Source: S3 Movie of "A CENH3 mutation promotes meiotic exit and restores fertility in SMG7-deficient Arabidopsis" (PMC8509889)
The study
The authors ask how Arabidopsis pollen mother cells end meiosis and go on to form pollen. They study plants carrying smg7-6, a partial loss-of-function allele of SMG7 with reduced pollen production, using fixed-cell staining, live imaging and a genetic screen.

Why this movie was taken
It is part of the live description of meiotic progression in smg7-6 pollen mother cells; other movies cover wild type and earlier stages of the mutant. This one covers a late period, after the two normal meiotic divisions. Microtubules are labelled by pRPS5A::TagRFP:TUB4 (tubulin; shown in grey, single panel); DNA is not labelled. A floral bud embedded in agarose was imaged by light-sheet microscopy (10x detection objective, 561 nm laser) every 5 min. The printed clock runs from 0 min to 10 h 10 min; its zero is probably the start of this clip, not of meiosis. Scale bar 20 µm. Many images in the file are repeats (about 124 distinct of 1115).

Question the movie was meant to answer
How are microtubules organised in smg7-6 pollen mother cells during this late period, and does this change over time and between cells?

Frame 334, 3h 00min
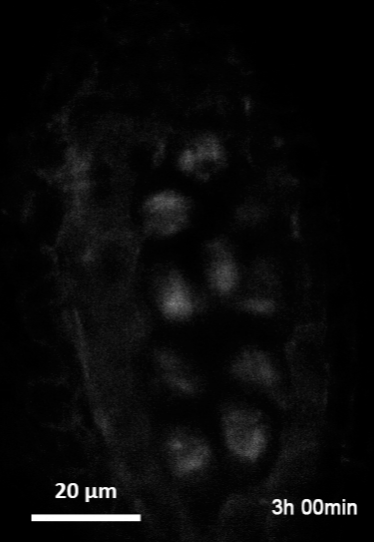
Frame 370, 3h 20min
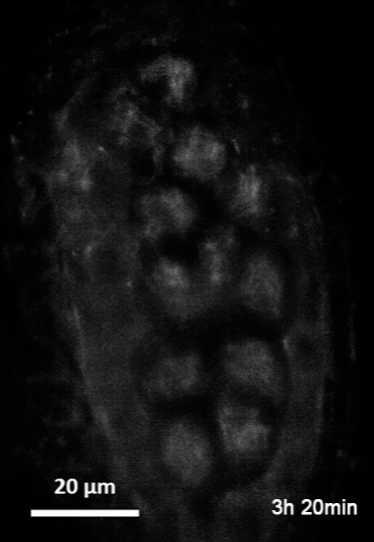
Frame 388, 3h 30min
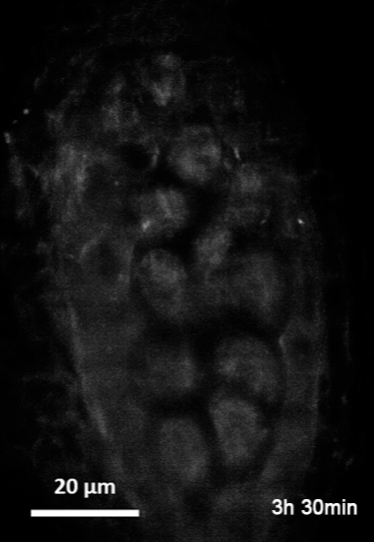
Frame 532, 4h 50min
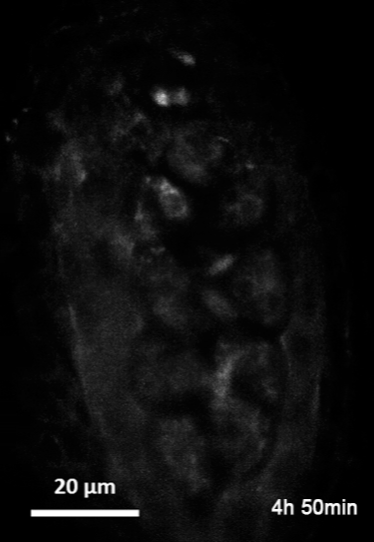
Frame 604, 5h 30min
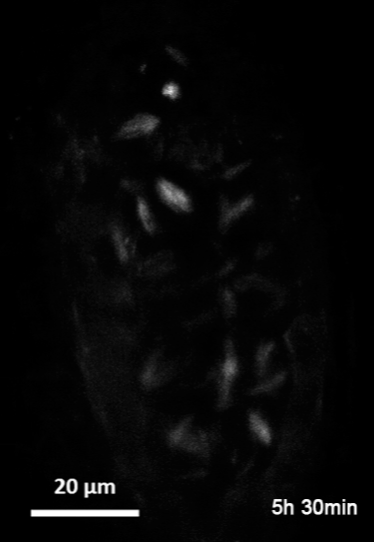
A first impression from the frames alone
One PMC shows unequal spindles in two rounds, then unequal compartments. Seen: at 2h 20min to 2h 30min this location has a larger rod beside a smaller one. At 5h 10min to 5h 50min it has a broad, bright spindle beside a thin one, and the thin one fades first by 6h. From 8h 10min it resolves into one larger, brighter body and two smaller, dimmer ones, which persist to the end. Inference: unequal chromatin sets, or unequal nuclei, may reassemble spindles in proportion to their content each round and then set the size of the final compartments. That would link repeated spindle cycles to unequal spores and reduced pollen. The notes describe these stages but do not link the size differences across them.

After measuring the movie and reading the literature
Unequal spindles, but the size link fails
In one mutant pollen mother cell one late round of division has a wide and a thin spindle, and the cell later shows unequal parts, but the earlier size difference evens out within 40 minutes and the wide spindle cannot be traced to the large part.

First, what could not be tested. The proposal needs DNA content, depth, and an unbroken track from each spindle to a final compartment. The movie has no DNA label, shows one plane, and its microtubules turn diffuse between rounds for well over an hour. The one test it allows, whether a size difference stays constant, came out against the proposal.

Pollen mother cells with the smg7-6 allele fail to leave meiosis cleanly, rebuild spindles repeatedly and form polyads. The first reader followed one cell and proposed that unequal nuclei keep their size through two rounds and then set compartment size.

In the earlier round (meiosis IV) the right spindle starts 3.0 to 4.5 times stronger than the left, is 1.1 to 1.6 times at 145-155 min, and falls to 0.6-0.8 at 170 min, by three methods. The reversal itself rests mainly on that last time point; the loss of the difference is firm. Widths are equal (ratio 1.00).

In meiosis V one spindle is wider. The width ratio is 1.44, against 1.00-1.22 in 8 of 8 wild-type metaphase II sister pairs. The intensity ratio is weaker evidence: its median of 2.0 equals the top wild-type pair (1.98), and it drifts from about 1.2 to 3.5. The thin spindle is nearly gone at 360-365 min while the wide one stays compact to about 370. Unequal chromatin could cause this, but so could fusion, since the wide spindle has a second arm as it forms. Cause is untested, and wild-type metaphase II is an imperfect control for a later mutant round.

At the end one body is brighter than two others in this plane; areas could not be measured reliably, and wild-type tetrads also show members of unequal apparent size. The wide spindle's poles point to both the big body and one small body, its centre 21-22 px from each. In 0 of 1 cells does a large spindle demonstrably become a large body.

The general idea is in print. The source paper, the nearest known, states that extra cycles give unequal chromatin and polyads, and its Figure 3A shows thick and thin spindles in one cell. A reviewer raised unequal capture of chromosomes. In triploid poplar, stray chromosomes form mini-spindles and then small cells. S2 also shows thick and thin spindles in late rounds, by eye and uncounted. What remains new is a width ratio and staggered fading from one cell in one round: an ordinary detail of a described defect.

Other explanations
1. The first reader's chain (unequal chromatin, proportional spindles each round, then compartment size): about 8%. For: MV width, unequal end bodies, scattered chromatids in Fig 2A. Against: MIV evens out with width ratio 1.00; no traceable identity for 1.5 h or more twice; broad poles face one big and one small body. The weaker claim, that the MV width difference reflects chromatin content: about 45%; untested (no DNA label). 
2. The broad MV spindle is two fused or overlapping spindles: about 30%, overlaps with the others. For: second arm at 300-320 min. Against: it seems to form round one rimmed nucleus at 275-295 min. 
3. Sectioning or tilt only: about 20%. For: MV intensity ratio equals the top wild-type pair. Against: width outside 8 of 8 wild-type pairs and earlier fading of the thin spindle. Caveat: wild-type MII spindles are a different stage, shape and movie. 
4. Timing difference between spindles: likely part of MIV (the left spindle forms late) and of the MV fading; it does not by itself explain the MV width.

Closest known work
Nearest: PMC8509889 (source; opened at length): same mutant and movies, unequal chromatin, polyads, Fig 3A thick and thin spindles. It does not measure spindle width or how long each spindle lasts. 
PMC5521839 (opened, passages): in triploid poplar, stray chromosomes form mini-spindles that give microcytes in polyads, and fused spindles occur; same logic, fixed cells, MII. 
PMC13284301 (opened, passages): smg7-6 extra divisions, unequal chromosome distribution, polyads, rescue by eif4a1; no spindle sizes in the passages read. 
PMC4752240 and PMC6559805: search results only, not opened. 
Left as new: one cell's width ratio and staggered fading in MV.

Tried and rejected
Whole-frame nearest-neighbour ratios: polluted by tapetal and noise blobs (56-70 'spindles' in wild-type MI). Automatic pairs: 4 wild-type, 5 smg7-6 MII (medians 1.0-2.3), 8 S3 MIV (1.1-2.9, 2 rank flips) and 1 S3 MV pair (1.26); pairs may mix cells, and they do not show that inequality grows in late rounds. Replaced by hand-assigned sister pairs. Half-maximum segmentation overstated MV ratios and cut the broad spindle at 315-320 min; replaced by apertures. Threshold areas of final bodies were unstable, the lower one varying 50-475 px. Following nuclei through the diffuse intervals failed. Counting broad/thin pairs in the other MV cells was not possible: spindles could not be assigned to cells (a check sheet).

